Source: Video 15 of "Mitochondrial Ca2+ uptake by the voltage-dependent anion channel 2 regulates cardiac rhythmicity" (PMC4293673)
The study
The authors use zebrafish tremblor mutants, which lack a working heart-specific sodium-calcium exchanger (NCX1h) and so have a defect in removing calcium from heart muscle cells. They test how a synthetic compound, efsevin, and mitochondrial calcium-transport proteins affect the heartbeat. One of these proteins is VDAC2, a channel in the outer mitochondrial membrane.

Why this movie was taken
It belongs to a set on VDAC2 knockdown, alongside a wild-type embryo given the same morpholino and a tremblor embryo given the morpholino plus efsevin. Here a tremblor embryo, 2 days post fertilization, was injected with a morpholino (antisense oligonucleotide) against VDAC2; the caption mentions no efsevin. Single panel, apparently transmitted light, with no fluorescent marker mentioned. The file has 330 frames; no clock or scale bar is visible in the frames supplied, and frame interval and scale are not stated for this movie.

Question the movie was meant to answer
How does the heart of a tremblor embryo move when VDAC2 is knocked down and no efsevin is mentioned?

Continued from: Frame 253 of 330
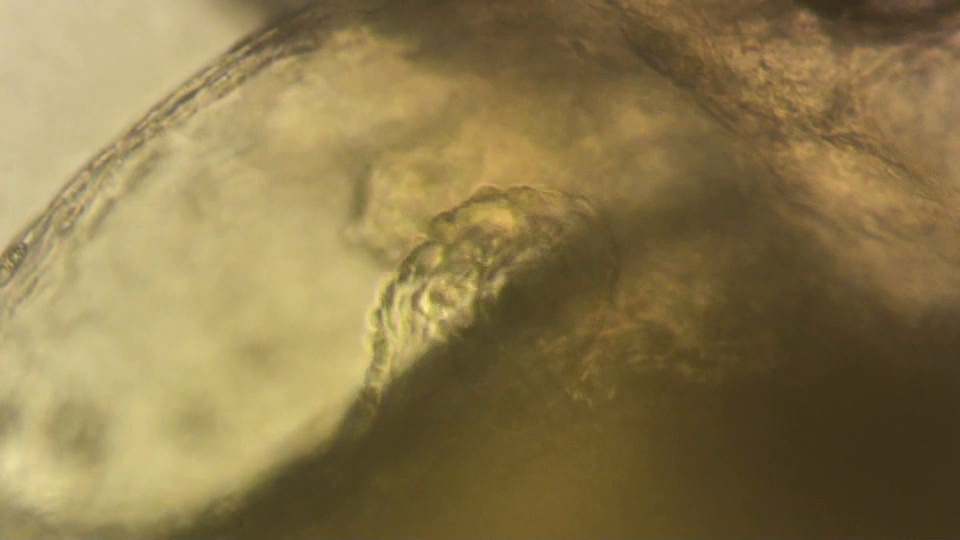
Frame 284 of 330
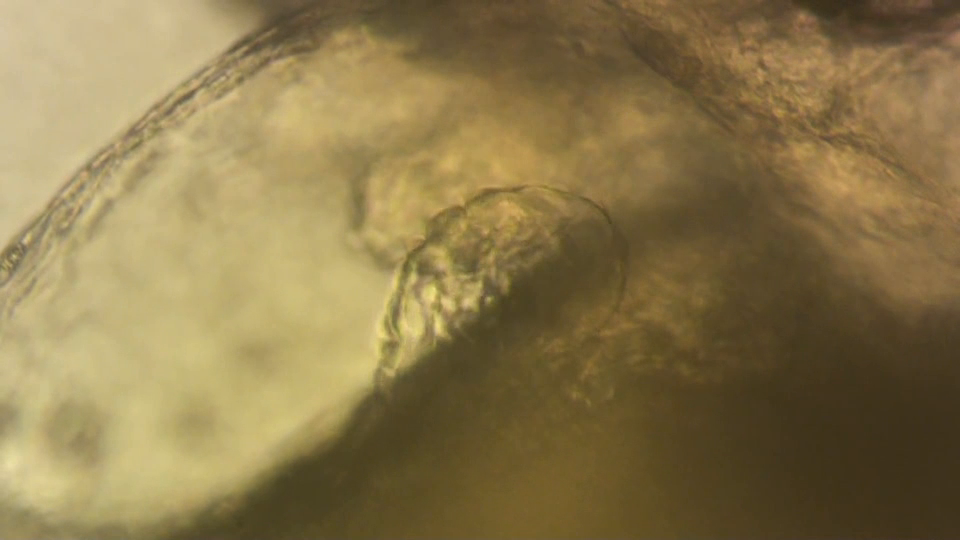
The chamber's muscle goes through nearly two more exchanges between dome and flank, ending in the flank's strongest contraction so far. The far dome relaxes first, its shoulder re-extending into a thin arch while the crest stays scalloped; the flank draws in slightly and then swells. The crest and near slope fill into a smoother dome, but the crest soon puckers again as the far shoulder slopes down a little past mid-interval. About ten frames later the flank is pulled in firmly below a notch at the dome's base, while the crest is smooth and the far shoulder widely arched.

The dome-then-flank order is clear in this second exchange. Excitation probably recurs but recruits muscle unevenly, perhaps because some cells are still clearing calcium without NCX1h. A circulating wave remains possible, and blood pushed from the flank may stretch the relaxed far dome. The probable ventricle shifts sharply for a few frames just as the near slope starts to draw in, probably because it is pulled along. A coordinated beat is still absent with VDAC2 reduced.

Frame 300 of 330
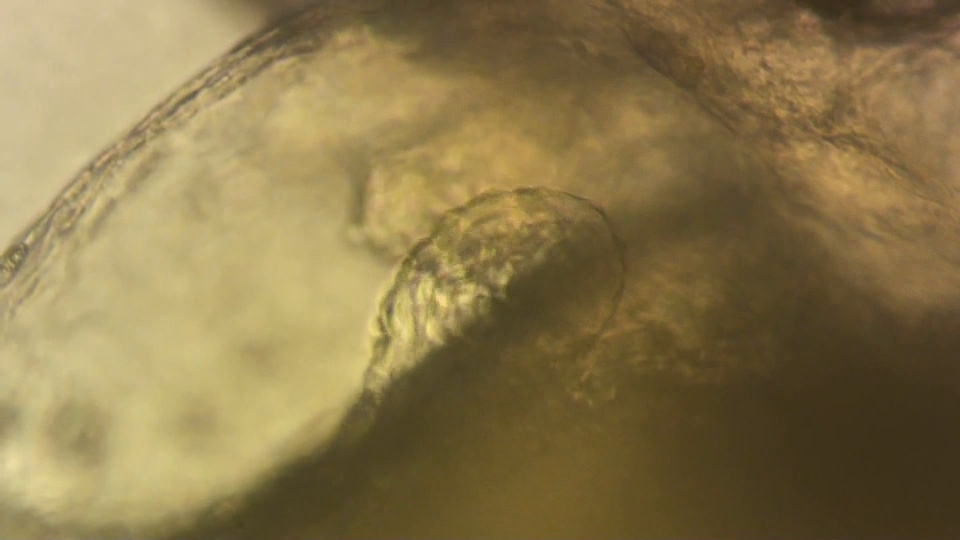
The flank muscle stays contracted for most of this interval and starts to relax only at its end, while the far dome stays extended. The near slope tightens once more over the opening third, leaving flank and slope as an oblique, bumpy wall. The near slope then eases out and the flank's compact bumps open into long, near-parallel folds, but the flank near the attachment remains drawn in until the last few frames, when it begins to swell and the notch at the dome's base merges into one convex contour. The crest gains only fine scallops, and the thin, wide arch of the far shoulder begins to move inward as the flank swells.

The flank has now been held in for nearly twenty frames, longer than in earlier rounds, so its cells have probably kept their calcium high or been re-excited before relaxing fully, as slow clearance without NCX1h would allow. The refilling begins together with the far wall's inward movement, which fits blood being pushed across from the dome. The fine crest scallops may be an early local contraction, but could be slack wall. The probable ventricle's edge holds steady, so no coordinated beat appears with VDAC2 reduced.

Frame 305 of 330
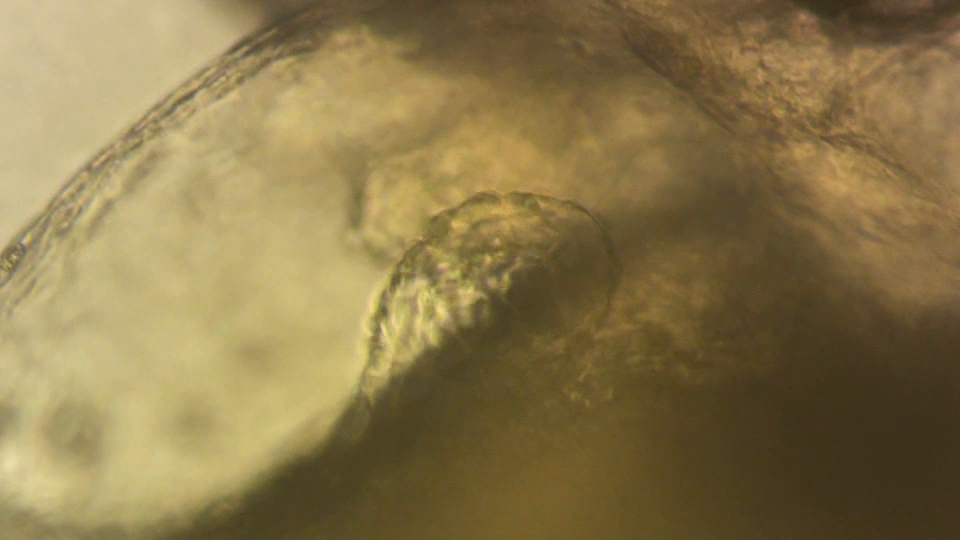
The flank near the attachment completes its relaxation as the dome muscle contracts. The flank swells outward over the first few frames with its long folds open, while the far shoulder draws inward and its thin outline fades. The crest's fine scallops coarsen step by step into distinct bumps, an oblique fold appears across the dome past the middle of the interval, and the convex contour breaks into a shallow step where dome meets flank.

This progression makes early contraction a better reading of the crest's earlier fine scallops than slack wall. Dome cells are probably raising their calcium just as flank cells have finished lowering theirs. Because flank and far dome move in opposite directions over the same frames, blood pushed from the dome probably contributes much of the flank's bulge. The order fits a travelling or circulating wave as well as separate out-of-phase territories. The probable ventricle shows no clear beat, so VDAC2 knockdown still shows no rescue.

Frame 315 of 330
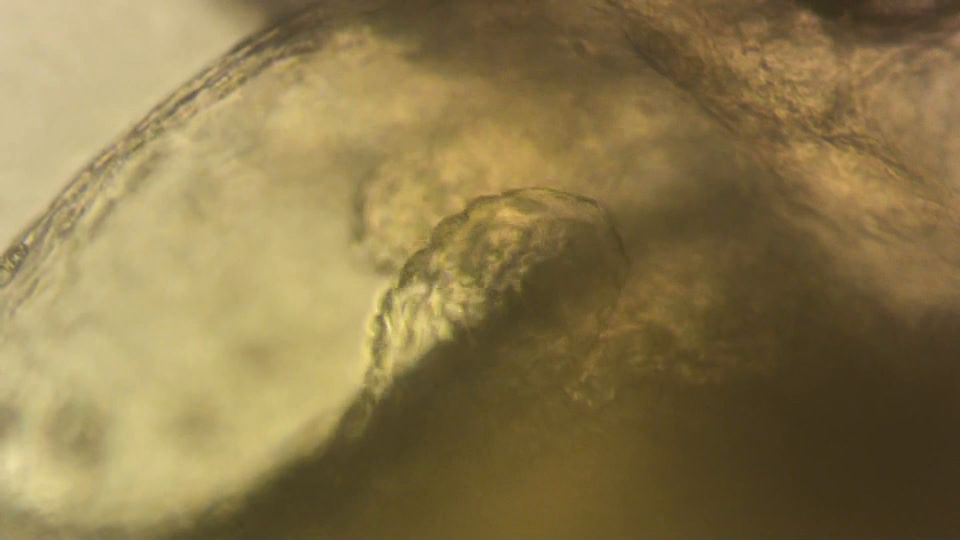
Contraction moves down the dome's near slope toward the flank as the far dome relaxes. The bumps on the crest first sharpen above a step at the dome's base. Over the middle of the interval, the near slope flattens into an oblique, scalloped wall. By the end the step lies lower, the upper flank has begun to draw in and its long folds are shortening, while the crest is smoother and the far shoulder has re-extended into a thin, wide arch.

Crest cells are probably lowering their calcium as cells nearer the attachment raise theirs. This is the same dome-to-flank order as in many earlier rounds, now seen over closely spaced frames, and favours a travelling wave, although separate out-of-phase territories could mimic it. Blood displaced from the near slope may help stretch the relaxed far shoulder. The probable ventricle is giving up its held posture: its outer rim recedes steadily and its free lower end starts to drop. That is too slow and isolated to be a beat, and may be relaxation or release from its neighbour's pull. Coordinated pumping is still absent with VDAC2 reduced.

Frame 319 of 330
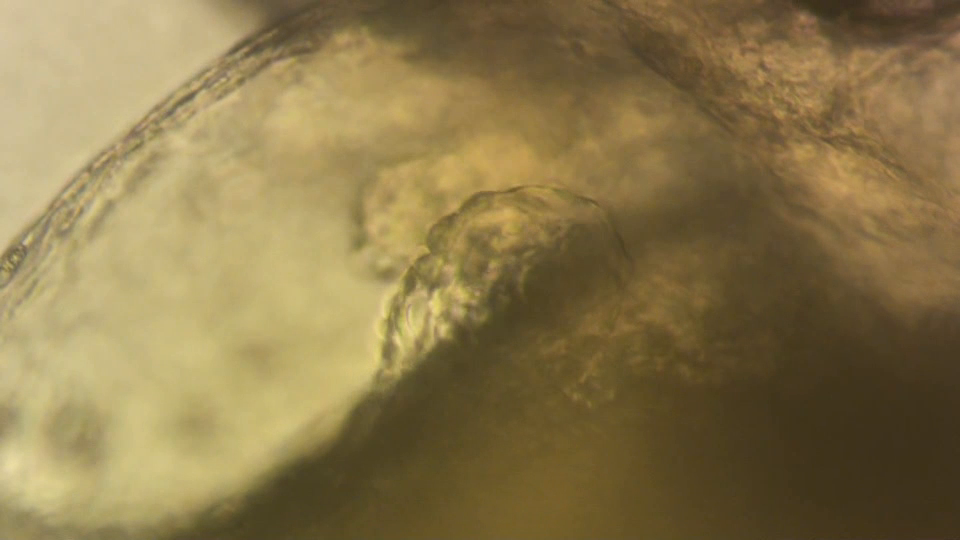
Contraction reaches the flank muscle nearest the attachment, completing the sweep that began on the dome. The lower flank draws inward frame by frame and its base shortens along the yolk, while its long folds crowd into short, rounded bumps. Just above, the near slope, flattened and scalloped at the start, begins to round outward by the end, so the step at the dome's base sharpens into a notch between relaxing and shortening muscle. The crest smooths further and the far shoulder stays thin and arched.

Near-slope cells are probably lowering their calcium as flank cells reach their peak, though blood pushed from the flank could also inflate the slope. The steady spread toward the attachment strengthens the case for a travelling, perhaps re-entrant wave over random twitching, but it cannot show that the wave circulates. The probable ventricle finishes sinking back to about its early posture as its lower end and upper rim drop. The near slope beside it is drawn in most deeply at this moment, so it may be pulled down. With VDAC2 reduced the mutant chamber still contracts in sections.

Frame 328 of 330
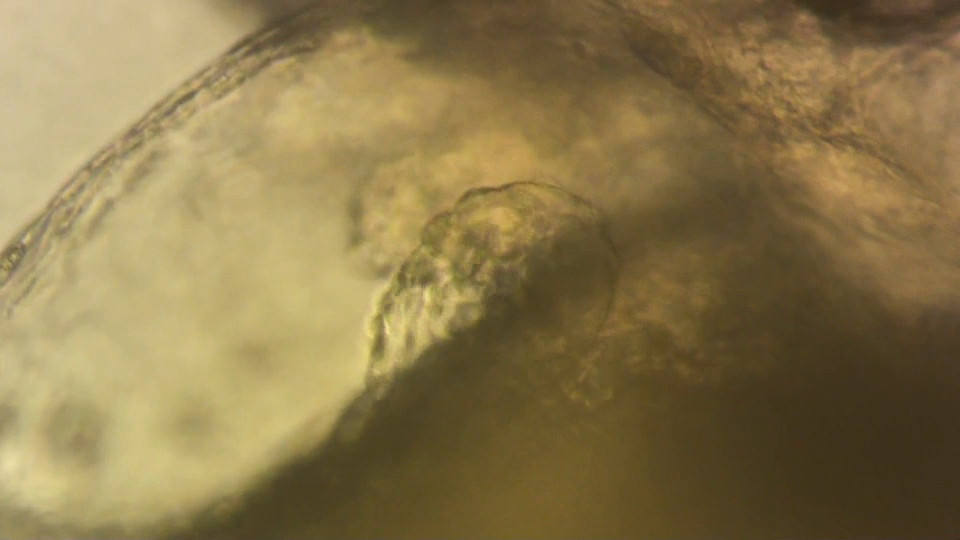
The flank muscle relaxes after its contraction while the far dome briefly tightens, so activity has come back to where the last sweep began. The notch at the dome's base smooths into one convex contour within the first few frames as near slope and flank refill, and the flank's compact bumps open into long, near-parallel folds. Over the same frames the far shoulder draws inward, by more than the embryo's own drift, and then starts to extend again. New steps appear on the near slope by the end, beside a bumpy crest.

Flank cells have probably lowered their calcium as dome cells raise theirs, and blood pushed from the dome may help the flank refill. This return strengthens the case for a recurring, possibly re-entrant wave, although a repeatedly firing dome focus or out-of-phase territories could look similar. The probable ventricle shows no distinct beat. With VDAC2 reduced and no efsevin mentioned, the mutant chamber still contracts regionally near the movie's end, without visible rescue.

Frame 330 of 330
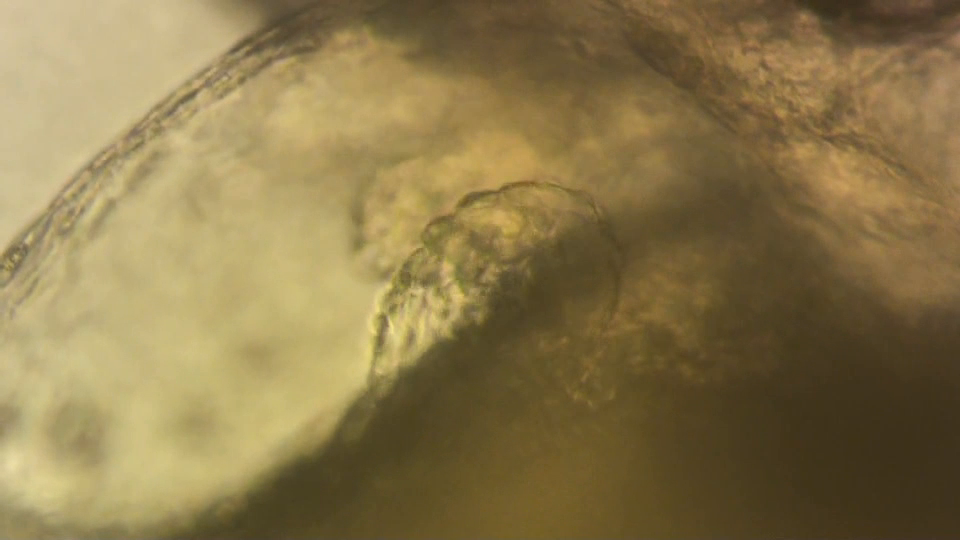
Contraction is starting down the dome's near slope again as the far dome relaxes, so the chamber's muscle repeats the order of the last sweep. The step between crest and near slope deepens over these last frames, the flank's long folds begin to break into shorter bumps, and the far shoulder extends outward, beyond any drift of the embryo. Cells on the near slope are probably raising their calcium while far-dome cells lower theirs, and displaced blood may help stretch the far shoulder.

Another start in the same direction strengthens the case for a recurring, perhaps re-entrant wave, but the movie ends before it reaches the attachment, and a repeatedly firing dome focus remains possible. The probable ventricle still shows no clear beat. With VDAC2 reduced and no efsevin mentioned, this embryo's heart contracts regionally throughout, without visible rescue; whether VDAC2 is needed for efsevin's effect requires the companion embryos.

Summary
In a healthy embryo, a pacemaker wave makes atrium and then ventricle contract, and each cardiomyocyte clears its calcium before the next beat. Tremblor cells lack NCX1h and clear calcium poorly; earlier work reports raised cytosolic calcium and loss of cyclic transients (PMC5576919). Mitochondria, reached through VDAC2, are another possible sink, reduced here by the morpholino.

The sharply focused chamber, probably the atrium, contracted region by region from the first interval to the end. Any one stretch tightened about every 20 frames, irregularly. In many rounds the far dome tightened first and the flank near the attachment about 10 frames later (12–24, 66–80, 141–154, 271–282, 305–319); in others the order was unclear (91–133, 239–253). The flank bulged while the far dome was tight, and the visible outline changed by only about 5% either way, so displaced blood probably moved mostly within the chamber. The probable ventricle showed no regular beat, but it shifted to a lifted posture around frames 153–160, held it with brief jerks, and sank back over 305–319. The distended pericardial space fits poor pumping. Calcium was not imaged, and real times cannot be given.

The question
With VDAC2 knocked down and no efsevin mentioned, this tremblor heart keeps moving, but in uncoordinated sections: one stretch of the probable atrium shortens while another relaxes, and the probable ventricle shows no regular beat. Frames 48, 150, 284 and 319 show the chamber's different regional shapes. The contrast with the companion wild-type embryo given the same morpholino is strong: its heart returns to nearly the same shape every 14 frames, whereas this heart never clearly does.

The movie answers clearly for visible movement in this chamber of one embryo, and partly for the whole heart, because the other lobe is blurred. It cannot show whether knockdown worked, whether it changed the mutant's motion (uninjected tremblor hearts also contract without coordination, PMC8416314), or whether efsevin needs VDAC2.

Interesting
1. The far dome tends to tighten before the flank through much of the movie, most clearly in 305–319. This could mean re-entry around the chamber or a repeatedly firing dome focus, so some fibrillation-like motion may be partly ordered. Confidence is moderate for the order, because the link is loose and rounds vary, and low for its cause. Fast voltage and calcium imaging of the whole chamber would separate these.

2. The probable ventricle does not beat but changes posture and holds it for about 150 frames. Its jerks tend to coincide with movement of the neighbouring near slope, so it may be pulled; a sustained contraction from high calcium is the alternative. Confidence is moderate for the movement and low for its cause. Refocusing on it, imaging its calcium and voltage, and pacing it directly would test this.

3. Long wall folds crowd into compact bumps as the flank draws in, and reopen as it fills (212–239, 315–328). Cardiomyocytes may still shorten and lengthen well locally, so coordination may fail more than contractility. Confidence is moderate, since slack wall could also pucker. Membrane- and sarcomere-labelled cardiomyocytes, measured cell by cell, would show it.

